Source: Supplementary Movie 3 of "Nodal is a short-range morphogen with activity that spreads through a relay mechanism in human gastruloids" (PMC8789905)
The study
The authors tag the endogenous signalling protein Nodal with the fluorescent protein mCitrine in human embryonic stem cells (ESI-017 line) and follow it in living cells, including in disc-shaped micropatterned colonies used as a 2D model of early germ layer patterning.

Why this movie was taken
It is one of three matched movies of such colonies treated with Activin, Wnt3A or BMP4; this one is BMP4. Both Nodal copies carry mCitrine (homozygous NodalCit/Cit). Nuclei are marked by CFP-H2B (blue in the frames). The other channel should be mCitrine-Nodal; its display colour is not stated but appears to be yellow. One colony on a circular micropattern (nominally 700 µm across) is shown as a maximum intensity projection from a spinning disk confocal, one frame every 30 min for about 43 h. The printed clock runs from 0 to 2610 min; the last frame is blank. Scale bar 100 µm.

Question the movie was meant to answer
Does the level of tagged Nodal in the colony change during BMP4 treatment, and if so, when and where?

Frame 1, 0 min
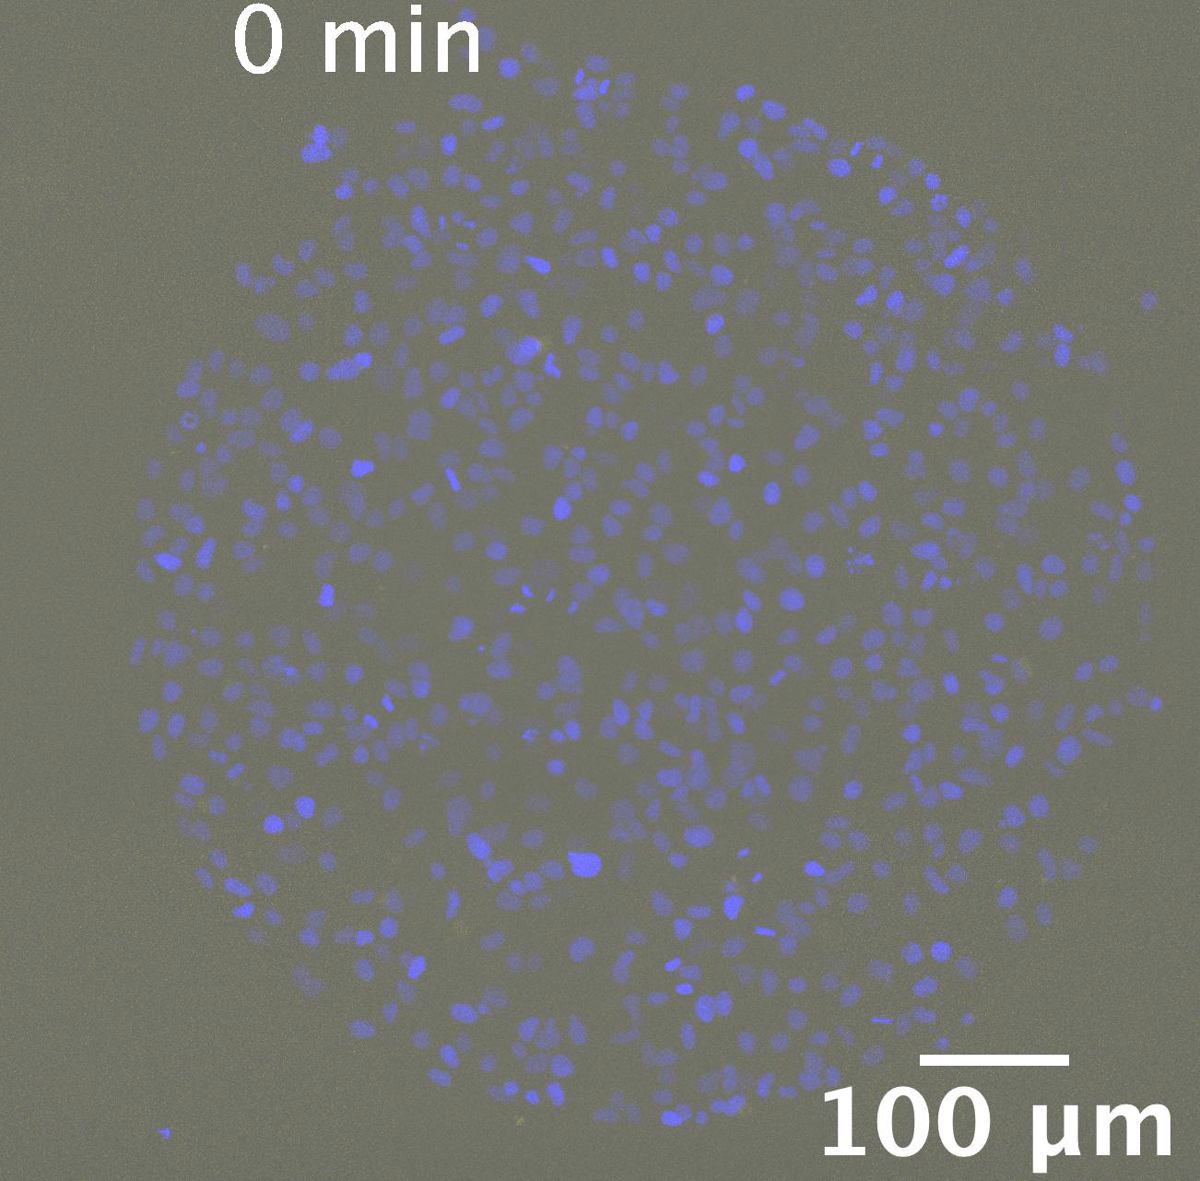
This colony is a sheet of human pluripotent stem cells confined to an adhesive disc, a flat stand-in for the embryo's epiblast just before gastrulation. In other studies of such colonies, BMP4 at first activates signalling in cells throughout the disc; within about 12 h induced Noggin and poor receptor accessibility in the centre restrict it to the margin [PMC6814242]. BMP signalling then induces Wnt, and Wnt helps switch on Nodal. Nodal is secreted, binds Activin-type receptors with a co-receptor and activates SMAD2/3, which promotes mesendoderm fates. It also induces more Nodal and its inhibitor Lefty, so its level can change sharply in time and space. Because both Nodal copies carry mCitrine, all Nodal the cells make should be tagged, although dilute secreted protein may escape detection.

At the start, the cells show no clear mCitrine-Nodal: the faint haze is as strong outside the colony as within it, so it is background, and the few weak specks form no pattern. Any basal Nodal, which pluripotent cells commonly express, is below detection here. CFP-H2B nuclei fill the disc in a fairly loose layer, with gaps between them and no ring or dense centre. The cells are cycling, since compact bars look like metaphase plates and close parallel pairs like separating chromosomes. The colony therefore appears proliferative and unpatterned, giving a low baseline for any later rise.

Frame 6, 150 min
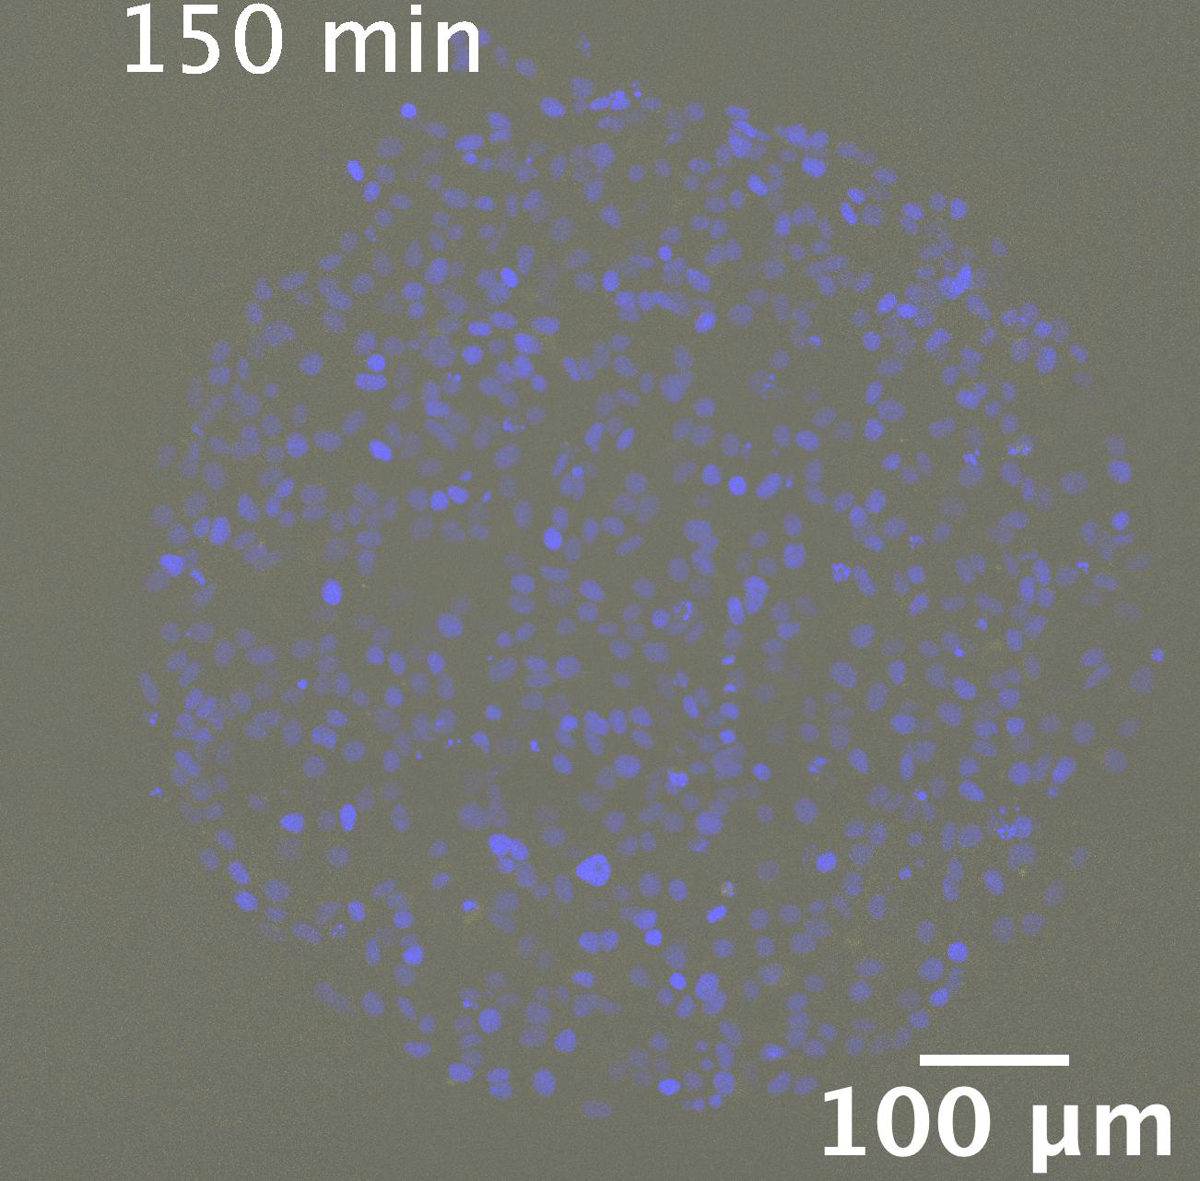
The cells still make no detectable mCitrine-Nodal two and a half hours in: the haze remains equal inside and outside the colony, and margin and centre look alike. A uniform colony is expected this early, because other work finds the first BMP response throughout the disc rather than at its edge [PMC6814242]. The silence itself fits a relay. BMP receptors phosphorylate SMAD1/5 within about an hour in other studies, but Wnt and then Nodal must be transcribed, translated and secreted, and mCitrine must mature. BMP signalling is probably already under way, but neither label reports it.

Cells do divide: one metaphase plate in the upper-left interior separates into two chromatin sets within 30 min, and these round up into daughter nuclei over the next hour. By 150 min compact plates look scarcer, while clusters of small CFP-H2B fragments are more common, suggesting some apoptosis, perhaps from handling or illumination stress. Nuclei along the upper margin sit slightly further inward, so the sheet may be tightening, and neighbours shuffle to leave shifting gaps, but no ring has formed.

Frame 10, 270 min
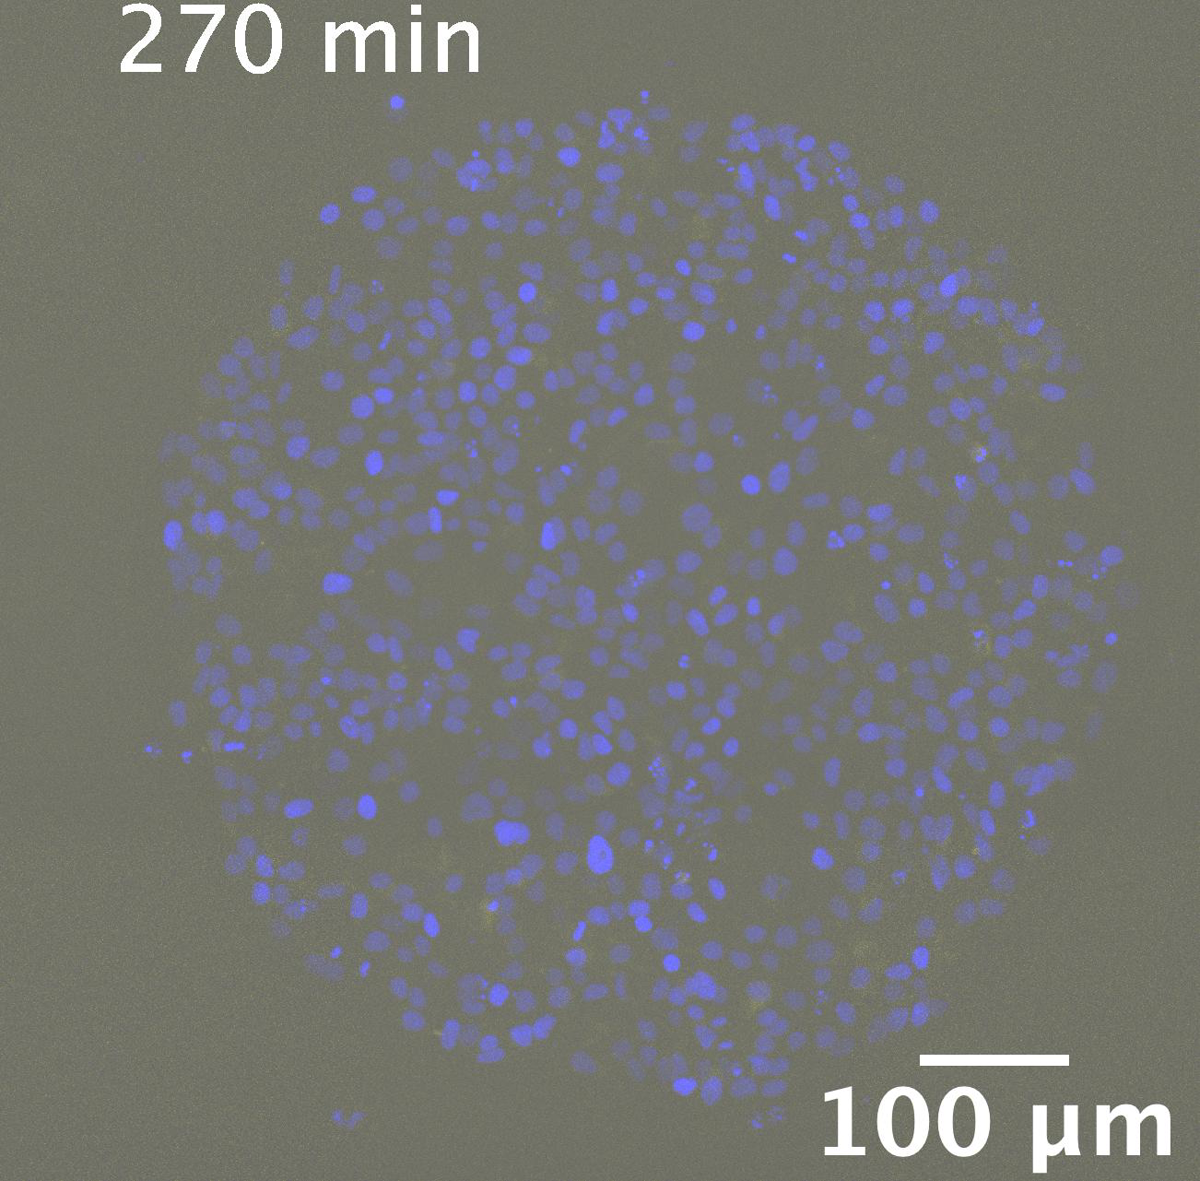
The colony begins to retract while its cells make no mCitrine-Nodal that can be told from background with confidence at 4.5 h. Averaged over many cells, the signal inside now exceeds the surroundings by a trace, alike at centre and flank; slight basal Nodal or autofluorescence would both fit. The few brighter specks are scattered, and some sit on fragmented nuclei, so they are more likely dying cells than the start of a relay response.

Cell gain and loss continue together. In the lower interior, one metaphase plate at 180 min becomes two daughter nuclei by 210 min, and a nearby cell divides by 240 min. Between them, a local group of cells appears to die: CFP-H2B fragments show up around 240 min and are more numerous and dispersed by 270 min, strengthening the case for apoptosis. Its cause is unclear; stress is as plausible as BMP4.

The right margin draws in by about 20–35 µm, two to three nuclear widths, and the left only slightly; the upper outlying cells are gone from the edge. This probably reflects stronger cohesion or contractility, but detachment could contribute.

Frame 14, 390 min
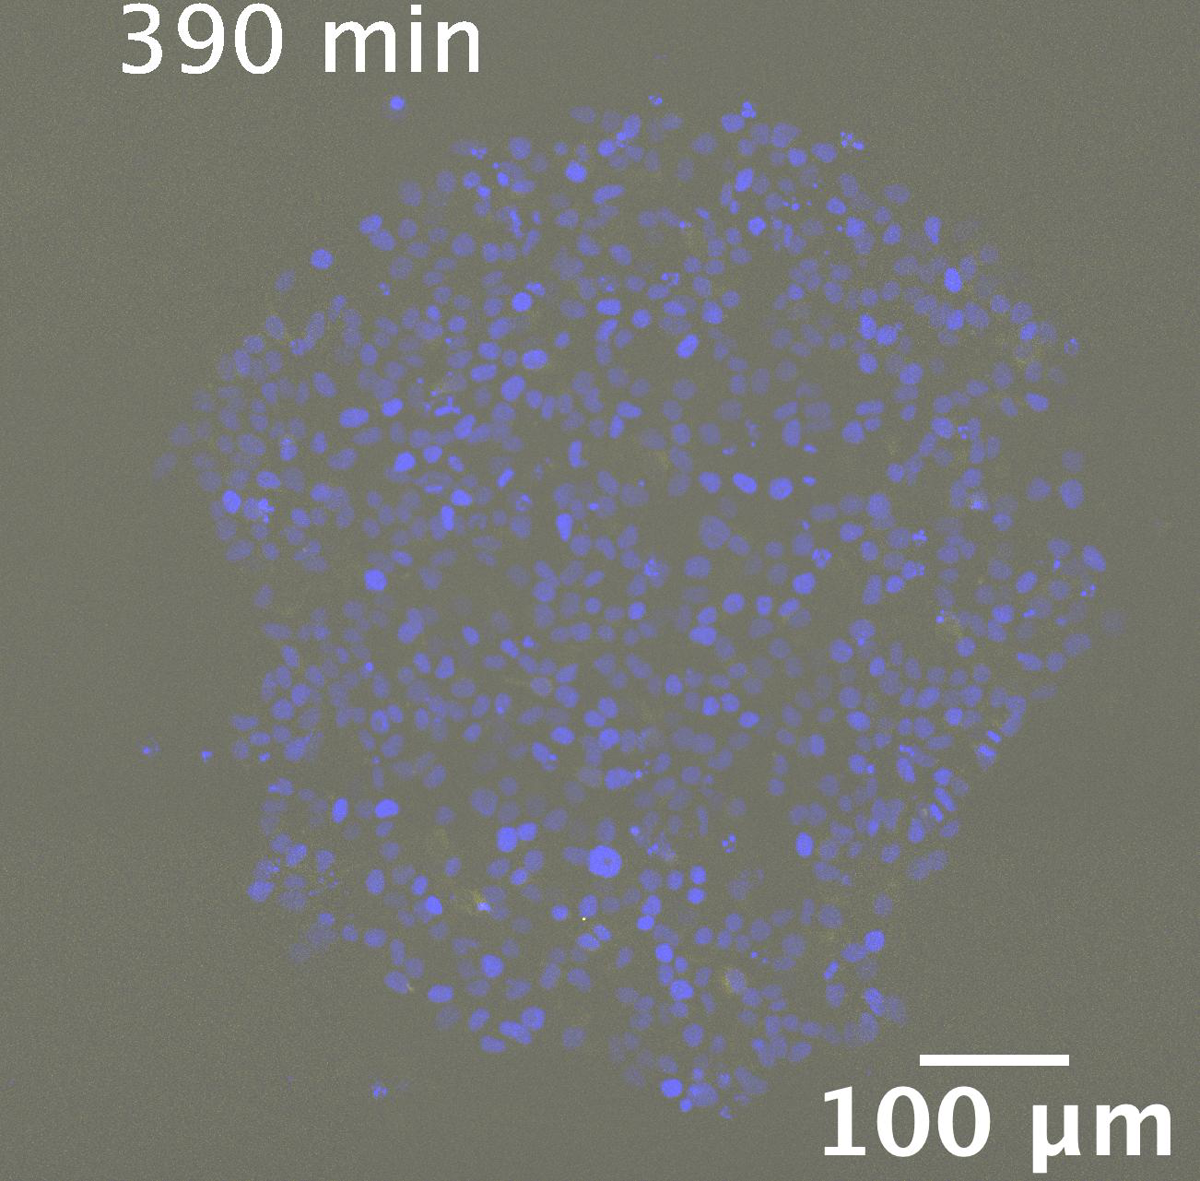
The colony's margin is now retracting unevenly, while the cells still make no detectable mCitrine-Nodal at 6.5 h. On the left and lower-right flanks, CFP-H2B nuclei move inward over successive frames, turning the disc's round outline into notches separated by lobes. Nuclei crowd behind the lower-right notch, so the sheet is being pulled in there rather than simply losing its edge cells. Probably actomyosin tension carried through cell junctions is overcoming adhesion to the substrate where attachment is weakest. This strengthens the earlier suggestion of tightening, although BMP4 need not be the cause: patchy adhesion or loss of ROCK inhibitor, commonly used at seeding, could do the same.

Proliferation continues: in the left interior, a metaphase plate at 300 min has become two separated daughters by 330 min. The cluster of apoptotic fragments in the lower interior has largely gone by 390 min, through engulfment or shedding, which these labels cannot distinguish. Retraction thus precedes any visible rise in Nodal.

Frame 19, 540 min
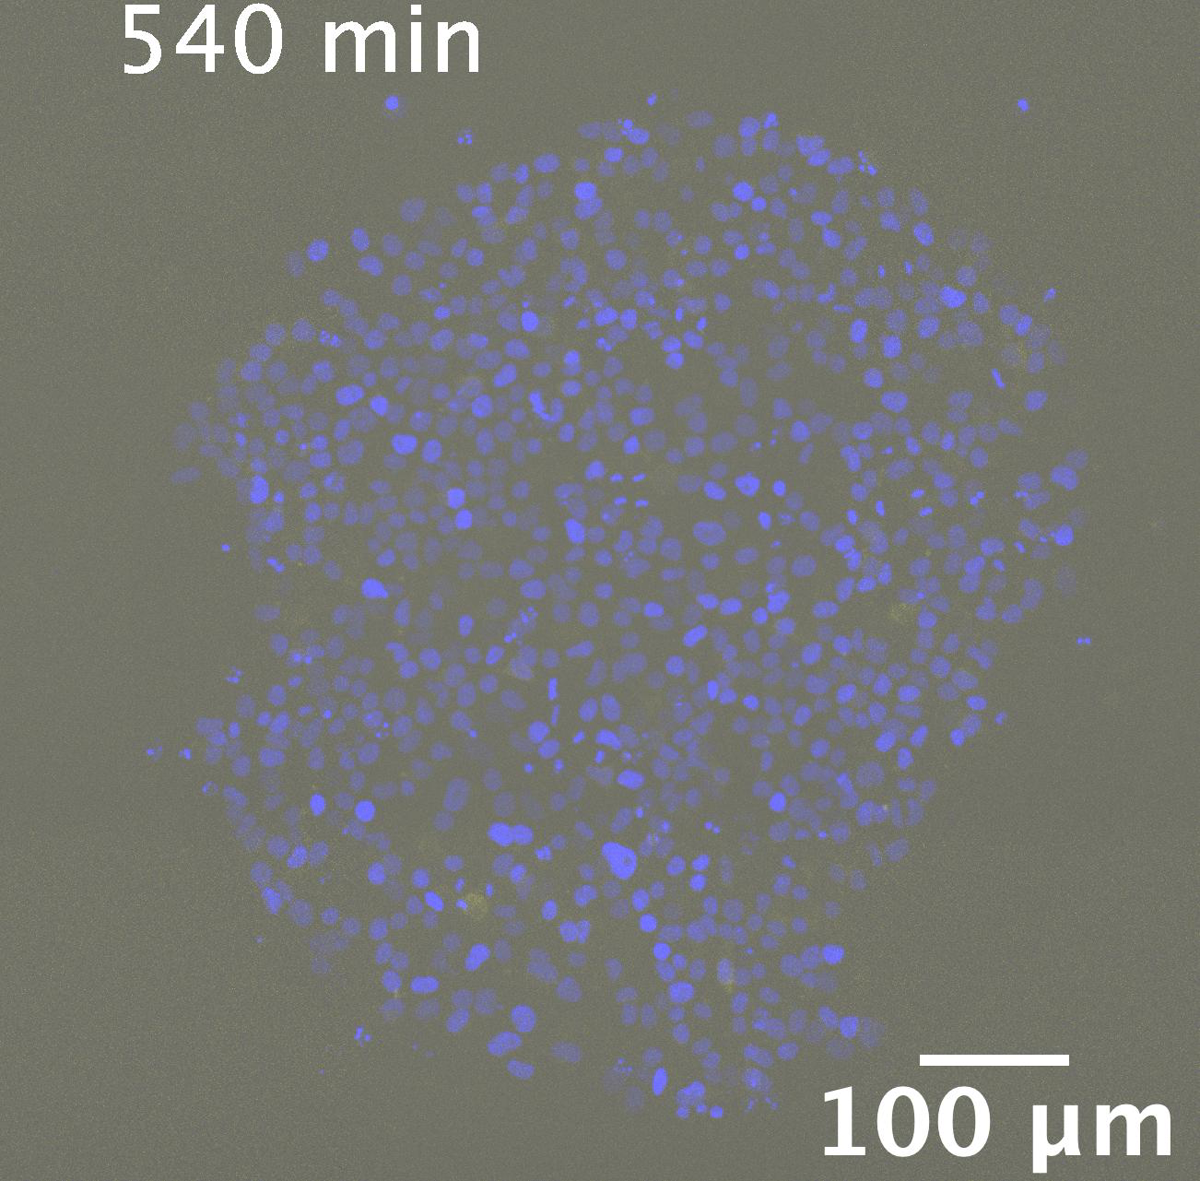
The colony keeps contracting along its right side, and its cells still show no rise in mCitrine-Nodal at 9 h. CFP-H2B nuclei on the right and lower-right flanks move inward by a further 25–35 µm, about two to three nuclear widths, progressively rather than in one jump. Nuclei now occupy some of the gaps behind them, so the cells appear to pack more evenly instead of merely piling up at the notch. On the left, the lobe below the notch spreads slightly outward, which means retraction is not uniform; local differences in adhesion or tension probably decide which edge holds.

The few weak mCitrine patches persist, and one moves inward with the sheet. They may be autofluorescent cells or debris, but rare Nodal-producing cells cannot be excluded. Metaphase plates and paired chromatin sets show that proliferation continues. An oversized lower-interior nucleus elongates around 480 min without visibly dividing and could be polyploid.

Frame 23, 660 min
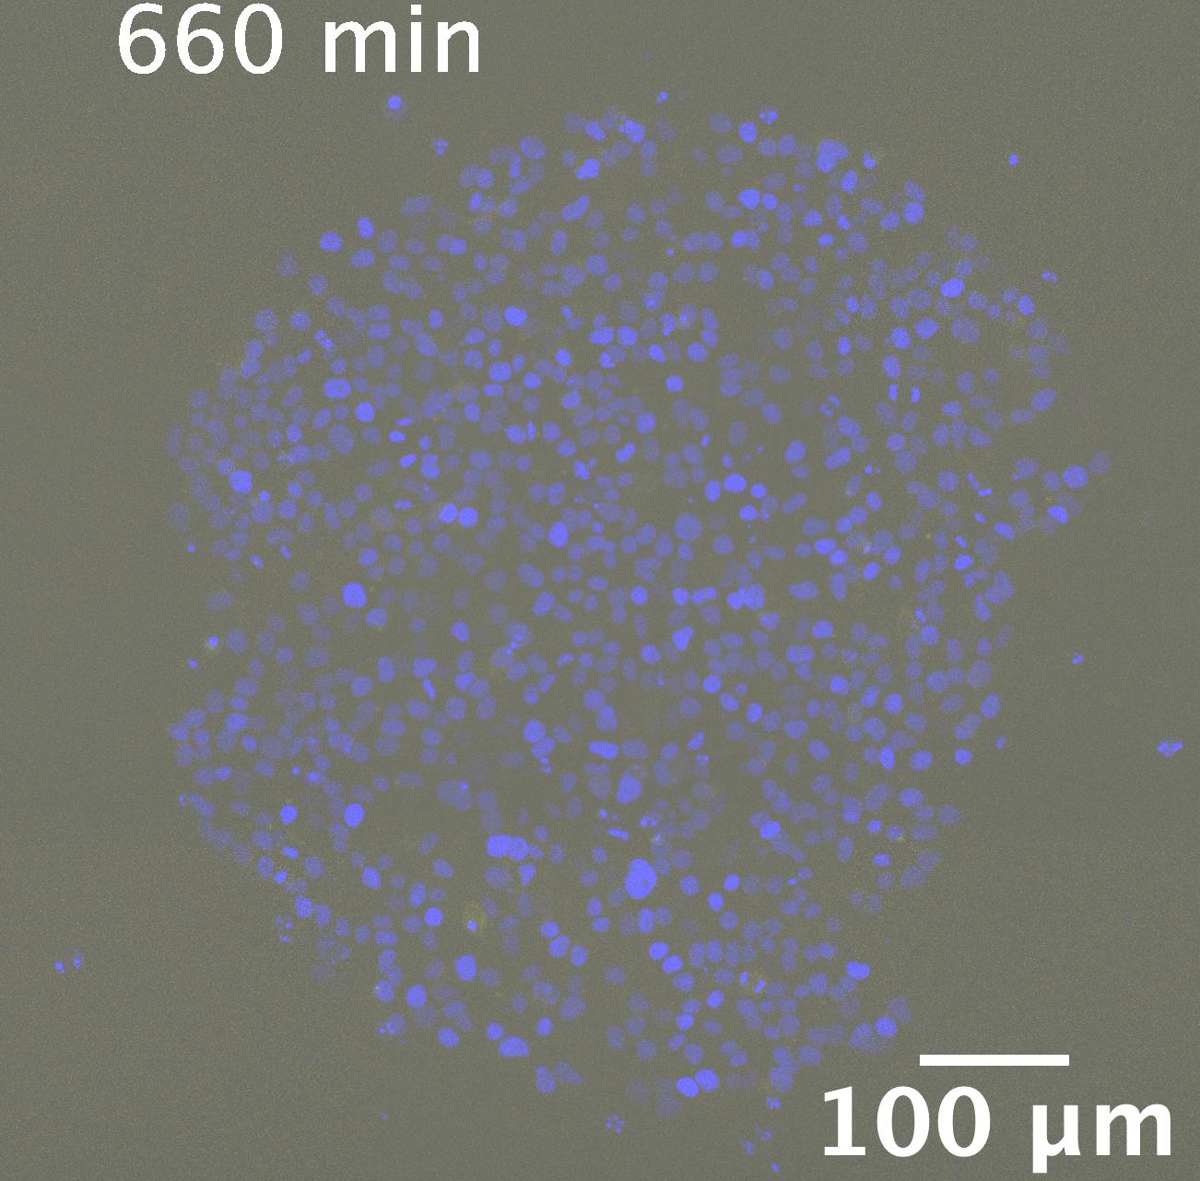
The colony now spreads back over part of the disc, still without visible mCitrine-Nodal at 11 h. On the left flank, nuclei move outward by roughly one to three nuclear widths, making the notch shallower and the lobe below it broader; the lower-right flank also advances slightly. The earlier retraction is therefore partly reversible there, probably because cells regain adhesion and division supplies new cells. On the right, however, the edge keeps drawing in beneath a lobe that holds its place, so tension remains uneven.

Proliferation continues: in the central-lower interior, condensed chromatin at 600 min becomes two separated sets by 630 min. The oversized nucleus rounds up but does not divide, consistent with polyploidy.

The weak mCitrine patches probably differ in origin. One surrounds a small, compact CFP-H2B body, suggesting a dying cell, whereas another appears beside paired chromatin bars at 660 min, possibly a living cell in anaphase. Neither spreads to neighbours, so no Nodal wave is detectable yet.

